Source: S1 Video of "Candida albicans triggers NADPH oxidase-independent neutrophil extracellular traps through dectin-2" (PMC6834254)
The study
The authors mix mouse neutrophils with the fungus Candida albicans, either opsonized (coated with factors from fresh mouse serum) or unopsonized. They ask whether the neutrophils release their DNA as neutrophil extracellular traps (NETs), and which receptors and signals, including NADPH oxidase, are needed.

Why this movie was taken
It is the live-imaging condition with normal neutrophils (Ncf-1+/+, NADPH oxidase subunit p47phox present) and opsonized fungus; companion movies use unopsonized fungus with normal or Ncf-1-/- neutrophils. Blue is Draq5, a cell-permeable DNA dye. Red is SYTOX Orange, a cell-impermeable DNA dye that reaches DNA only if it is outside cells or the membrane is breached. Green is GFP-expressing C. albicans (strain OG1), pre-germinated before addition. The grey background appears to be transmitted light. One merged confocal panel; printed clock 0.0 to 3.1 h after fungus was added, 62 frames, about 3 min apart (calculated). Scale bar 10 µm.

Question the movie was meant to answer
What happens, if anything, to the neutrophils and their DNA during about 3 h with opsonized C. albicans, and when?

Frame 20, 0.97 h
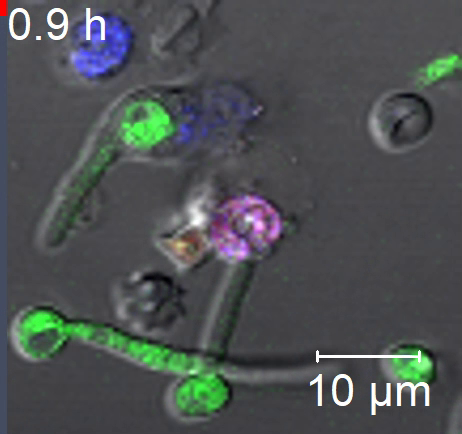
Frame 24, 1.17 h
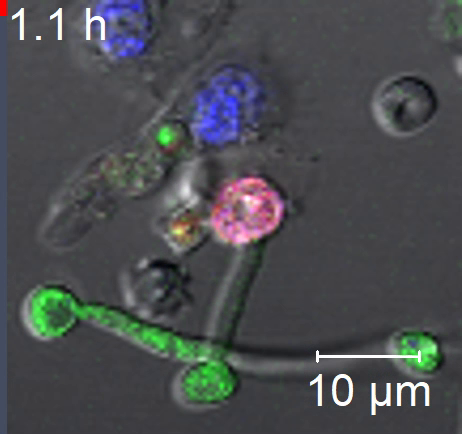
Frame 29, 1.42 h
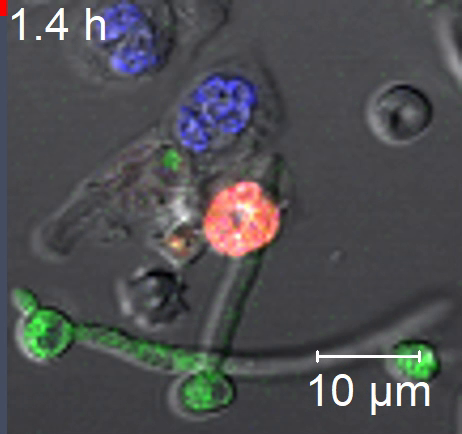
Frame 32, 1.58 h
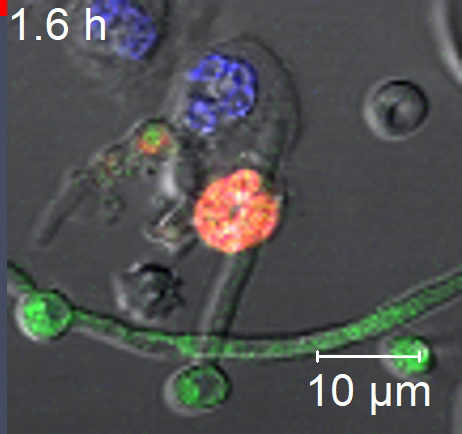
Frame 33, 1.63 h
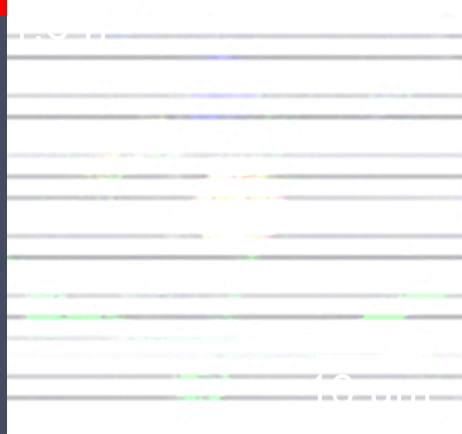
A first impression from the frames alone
A hypha crossing the dead nucleus may open its chromatin mechanically. Frames: the hyphal tip touches the SYTOX-positive cell at about 0.97 h, measurable nuclear swelling starts near 1.1 h, and the hypha emerges on the far side by 1.42 h. A cleft in the DNA at 1.68 h lies where the hypha passes, and at 1.83-1.93 h the DNA is grooved and lobed along it. The second lysed neutrophil has no hypha across its nucleus and stays compact to 3.1 h. Inference: a growing hypha may tear the nuclear envelope or corpse and let chromatin gel escape, so DNA spread would depend on the fungus as well as the neutrophil. The hypha could also simply pass underneath, and the second cell had about 1 h less time.

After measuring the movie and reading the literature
Dying neutrophil's DNA swells over a passing hypha
In one dying neutrophil a fungal filament crosses the nucleus at unchanged speed just as the nucleus shifts slightly and begins to swell, but the DNA is not visibly cut, and one nucleus that no filament was seen to cross also doubles in area.

The tests that would settle this cannot be run here: there is no z-stack, no lamin or membrane label, and no opsonized, time-matched cell without a hypha. Everything below rests on one crossed nucleus and one uncrossed one.

A neutrophil that touched Candida within minutes becomes leaky to SYTOX at about 0.4 h. At 0.91-0.97 h the tip of another hypha reaches it, and by 1.32 h the tip is visible beyond it. DNA area is at its minimum at 1.07 h, grows slowly to 58 um2 at 1.58 h, then fast to 161 um2 at 1.98 h; a second threshold gives the same course. The notch where the hypha leaves the DNA is real.

The groove is mostly shading in the transmitted-light image. DNA signal along the hypha is only 6-7% lower than beside it. A hypha piercing the gel in the imaged plane should exclude DNA; one above or below need not. Growth across the cell is not slowed, about 1 um per frame. The DNA expands equally along and across the hypha. The rapid expansion starts at least 15 min after the tip has left.

The cell offered as a comparison is no control: at 3.1 h its dye balance equals that of the first cell at 1.12 h, before it swelled. In S3, one nucleus with no hypha seen across it doubles in area, so crossing is not required for swelling. That movie has unopsonized fungus and Ncf-1-/- cells, and its DNA never disperses fully. S2 does not help: most of its swelling comes after hyphae overlie it.

Against my reading, three changes fall in frames 22-26 as the tip passes: the nucleus shifts about 0.8 um, the SYTOX rise steepens beyond the earlier trend, and swelling begins. A push is plausible. The neighbouring neutrophil also moves then, the stage jumps, and a single coincidence cannot show cause.

The best explanation, about 75%, is self-driven chromatin swelling, known to rupture nucleus and membrane in NETosis (PMC6138659), here moulded around a hypha. The source prints stills of this cell in Fig 2C and, in the passages read, does not discuss the hypha. Piercing of macrophage membranes by hyphae is known (PMC6189146). What remains new is one coincidence. Deciding needs z-sections with a lamin label and many time-matched crossed and uncrossed cells.

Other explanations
(1) The hypha mechanically opens the corpse or nuclear envelope, or hastens its opening. About 17%. For: three changes coincide with the transit; S2 swelling follows overlap. Against: no slowing, no slit, isotropic spread, late burst, and the S3 nucleus. A tear without a visible slit is not excluded.
(2) The hypha acts chemically or by contact rather than by force. About 7%. Candidalysin induces NET-like structures (PMC10626426). Nothing here separates it; this cell had touched fungus since 0.05 h.
(3) The neighbouring neutrophil, whose lamella closes in at 1.0-1.5 h, made the nudge. Open, for the nudge only.
(4) Drift, focus or clipping. About 1% for the main expansion, which is seen under two thresholds. A focus change near frame 24, when the stage jumps about 1 um, could add to the SYTOX step and is not excluded. White frame 33 was left out.

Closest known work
Nearest: PMC6138659 (passages opened): single-cell live imaging of human neutrophils; chromatin area is flat, then expands and ruptures nuclear envelope and membrane by its own swelling. Same: staged area change. Differs: PMA, LPS or ionophore, no fungus; here SYTOX entry precedes swelling.
PMC6834254 (source, opened): same cell; the hypha is not analysed in the passages read.
PMC6189146 (passages opened): hyphae formed inside macrophages pierce the host membrane. Differs: macrophages, membrane not nucleus, outgrowth from inside.
PMC10626426 (passages opened): candidalysin and hyphae induce NETs or NET-like structures; chemical.
PMC6046457 (passages opened): hyphae but not yeast-locked Candida trigger NETs in mouse neutrophils; no crossing in those passages.
PMC8053999 (abstract in a check, not opened): macrophages fold hyphae.
Left as new: one instance in which hyphal transit coincides with a nudge and the start of swelling.

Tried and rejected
Groove as missing DNA: rejected. Hypha slowed by the nucleus: not seen (automatic tip readout fails in frames 18-26 while the tip is hidden, so only entry and exit were used). Spread directed by the hypha: rejected. Second cell as control: rejected, earlier stage. My own first claim that S2 swells before hyphae cover it: withdrawn, it depends on the threshold. SYTOX rise as one smooth curve: not supported, a two-line fit breaking at frame 22 is better (squared error 713 against 2008 for a quadratic, with one more free parameter or so). Lower S3 cell: unusable, cut by the frame and overprinted. First S3 measurement was clipped by its box and replaced by a check.

